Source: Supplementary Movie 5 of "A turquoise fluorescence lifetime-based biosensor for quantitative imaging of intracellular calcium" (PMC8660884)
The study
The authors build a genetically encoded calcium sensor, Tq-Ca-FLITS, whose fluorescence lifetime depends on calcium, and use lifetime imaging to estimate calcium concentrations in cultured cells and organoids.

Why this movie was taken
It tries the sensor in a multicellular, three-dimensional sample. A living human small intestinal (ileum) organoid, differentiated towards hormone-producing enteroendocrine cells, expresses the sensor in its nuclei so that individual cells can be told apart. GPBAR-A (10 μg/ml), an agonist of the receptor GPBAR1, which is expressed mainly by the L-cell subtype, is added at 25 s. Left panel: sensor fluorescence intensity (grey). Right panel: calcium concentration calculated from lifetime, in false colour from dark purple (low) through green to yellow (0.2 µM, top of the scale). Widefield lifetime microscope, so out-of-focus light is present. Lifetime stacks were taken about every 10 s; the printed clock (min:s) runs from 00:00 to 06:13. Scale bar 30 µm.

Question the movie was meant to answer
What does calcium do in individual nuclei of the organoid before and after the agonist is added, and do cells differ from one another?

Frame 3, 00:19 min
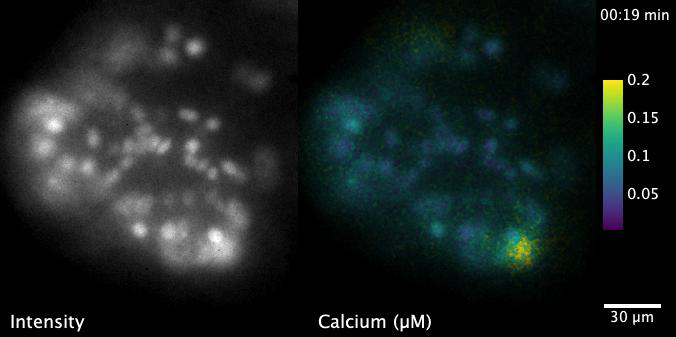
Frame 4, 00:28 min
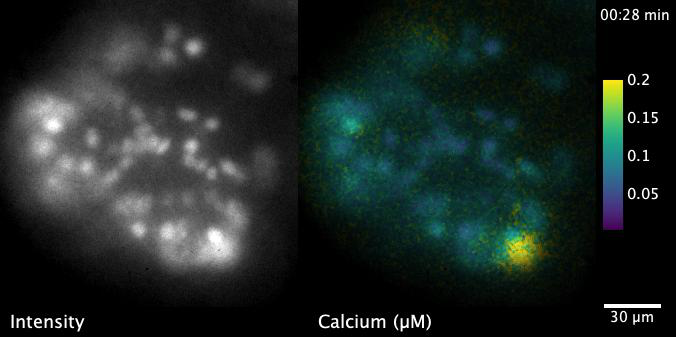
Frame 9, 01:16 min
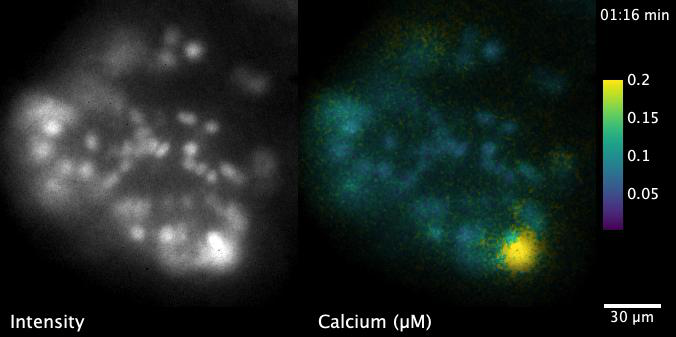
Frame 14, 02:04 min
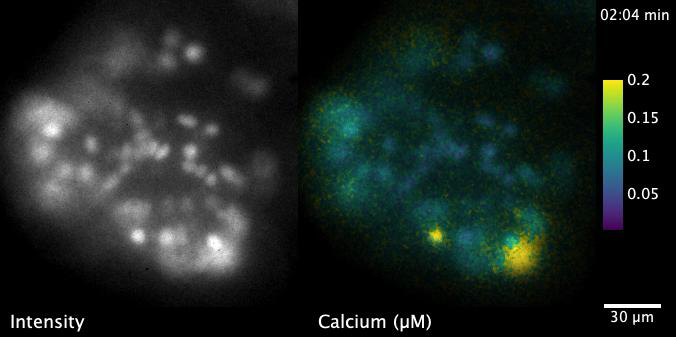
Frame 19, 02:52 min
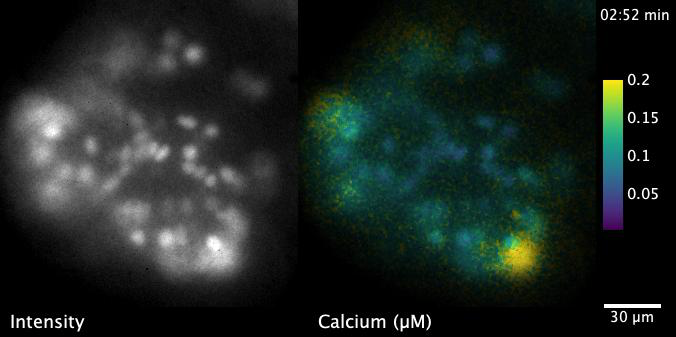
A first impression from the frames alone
One cell goes from one-stack pulses to long bursts, with a ramp before some of them. Seen: this nucleus gives isolated pulses at 9, 47 and 67 s. It then gives a larger rise at 124 s, a roughly one-minute elevation from 201 to 258 s, a brief pulse at 277 s, and another large rise from 344 s that is unfinished at the end. Calcium creeps up one or two stacks before the 124 s peak, and the sensor brightens before the 344 s jump. Its level between events moves from about 0.1 to about 0.13 µM. Known: in excitable endocrine cells, cAMP can increase L-type current and firing. Inference: the cell may be changing firing mode, from single bursts to plateau-like bursting, with a pacemaker-like ramp that reaches threshold. That would be a change in burst duration more than in rate. Only one pre-drug pulse was recorded, so an intrinsic slow rhythm remains possible.

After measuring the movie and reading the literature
One gut cell's calcium pulses, some longer later
One cell in a human gut organoid gives several brief calcium pulses and, later in the recording, two longer ones, but seven events (one before the drug) are too few to show that the cell changed its way of firing or that the drug caused it.

The tests that would settle this claim - vehicle addition, a long baseline of the same cell, a channel blocker, staining for cell type - cannot be run on this movie, and those that can be run do not support a change of firing mode.

The gut's hormone-producing cells are electrically excitable, so separate calcium pulses in one of them are expected. Here one nucleus gives seven events, at 9, 47, 67, 124, 201-258, 277 and 344 s onwards, lasting 1, 1, 1, 2, 7, 1 and at least 4 stacks. Six stand out from the surround; the 47 s event does not. Intensity and lifetime rise together, so movement is a poor explanation. Peaks reach the top of the colour scale, so their height is not measurable.

Later events tend to be longer, but over twelve threshold settings the chance probability is 0.086 to 0.42, and a one-stack pulse follows the long burst. One event falls in about 205 s without drug and six in 348 s after it, p = 0.20. In favour of a change, both long bursts are late, the trend is positive at every threshold, and the paper's unstimulated panel, about 180 s, is quiet for this row.

The rise in level between bursts is shared: quiet regions rise by 5.3 nM per minute, the surround by 4.2, this cell by 3.7, after a step across the field as the drug goes in. A lifetime ramp precedes the 124 s event but not those at 201, 277 or 344 s. Before 344 s the sensor brightens while its lifetime reading stays put. Similar one-stack intensity leads appear at some histamine onsets in HeLa and endothelial cells, so a generic effect is as likely as a pacemaker.

The source already plots this time course in the square-marked row of Fig. 5g and mentions 'occasional spikes up till 250 nM'. It does not discuss burst length; Fig. S15 is only a sensor control. The nearest mechanism paper, on mouse L-cells, finds that GPBAR-A increases L-type current and evoked firing but does not by itself raise calcium. In human L-cells it increases evoked firing.

What is seen is one nucleus with events of mixed length on a shared rise. That it is an endocrine cell, that the events are electrical, and that the drug acts on it are untested. I give irregular activity about 70% and a drug-driven change of mode about 15%.

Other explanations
1. GPBAR1/cAMP-driven shift to longer, plateau-like bursts: about 15%. For: GPBAR-A raises L-type current by about 20% and evoked firing in mouse L-cells and evoked firing in human L-cells; long bursts come late; unstimulated row quiet. Against: 1 cell, 2 long events, lengthening and rate not significant; a short pulse follows the long burst; GPBAR-A alone did not raise calcium in mouse L-cells. Tests needed and not possible here: vehicle addition, long baseline, channel blocker, cell staining.
2. Response to the addition (flow, temperature, vehicle) or to light: about 12%. For: quiet regions step up together at 28 s (intensity +10%, calcium about 0.075 to 0.085-0.098 µM) and keep creeping up. Against: large bursts are confined to individual cells.
3. Pulses wholly from drift, focus or spill-over: under 3%. Intensity and lifetime rise together (lag-zero correlation 0.75) and the source heatmap shows the same events.
4. Pacemaker ramp as a regular feature: not supported (1 of 4 tested events). The brightening at 335 s without lifetime change may be calcium rising partway through a stack; inference, compatible with onset leads in Movies 2 and 3.

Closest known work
Nearest: PMC8660884 (source, opened): same time course plotted in Fig. 5g. Left as new: only the unproven reading that bursts lengthen.
PMC5784317 (opened, passages): mouse ileal organoid L-cells; GPBAR-A raises cAMP, L-type current (about 20%) and evoked firing; spontaneous spikes 0.3-3.5 Hz. Differs: GPBAR-A alone gave no calcium response; 30 s rolling averages would blur pulses; no burst-duration analysis in the passages read.
PMC7342002 (opened, passages): human ileal L-cells, 20/52 firing spontaneously; GPBAR-A increases evoked spikes. Differs: identified cells, 2D culture; no minute-scale bursts in the passages read.
PMC8590067 (opened, passages): human duodenal motilin cells; GPBAR-A increases evoked spikes; 9/10 spontaneously active. Differs: other cell type.
PMC9450890 (opened, passages; abstract used): fly enteroendocrine cells show single-cell calcium oscillations. Differs: species, no agonist.
PMC3261773 (opened, passages): pituitary model in which burst duration varies with BK and K conductances. Differs: bursts of seconds, other cell.

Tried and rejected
- A cell-specific inter-burst rise: rejected; slope no greater than in quiet regions.
- A ramp before every large event: rejected; 1 of 4 tested.
- Lengthening: not significant at any of 12 threshold settings.
- A rate rise after the drug: not significant, p = 0.20.
- Pulses as drift or duplicated frames: drift is smooth (about 10 px), no frames duplicated.
- A consistent one-stack intensity lead in this cell: lag +1 correlation 0.07 against 0.75 at lag 0.
- My first control script failed; repeated in a check.
- My 'quiet' set is imperfect: regions 22, 28, 39 and 40 also exceed the field by 0.05 µM at times.
- A search for published burst-duration changes in gut endocrine cells under GPBAR1 agonist found none, but covers titles and abstracts only.

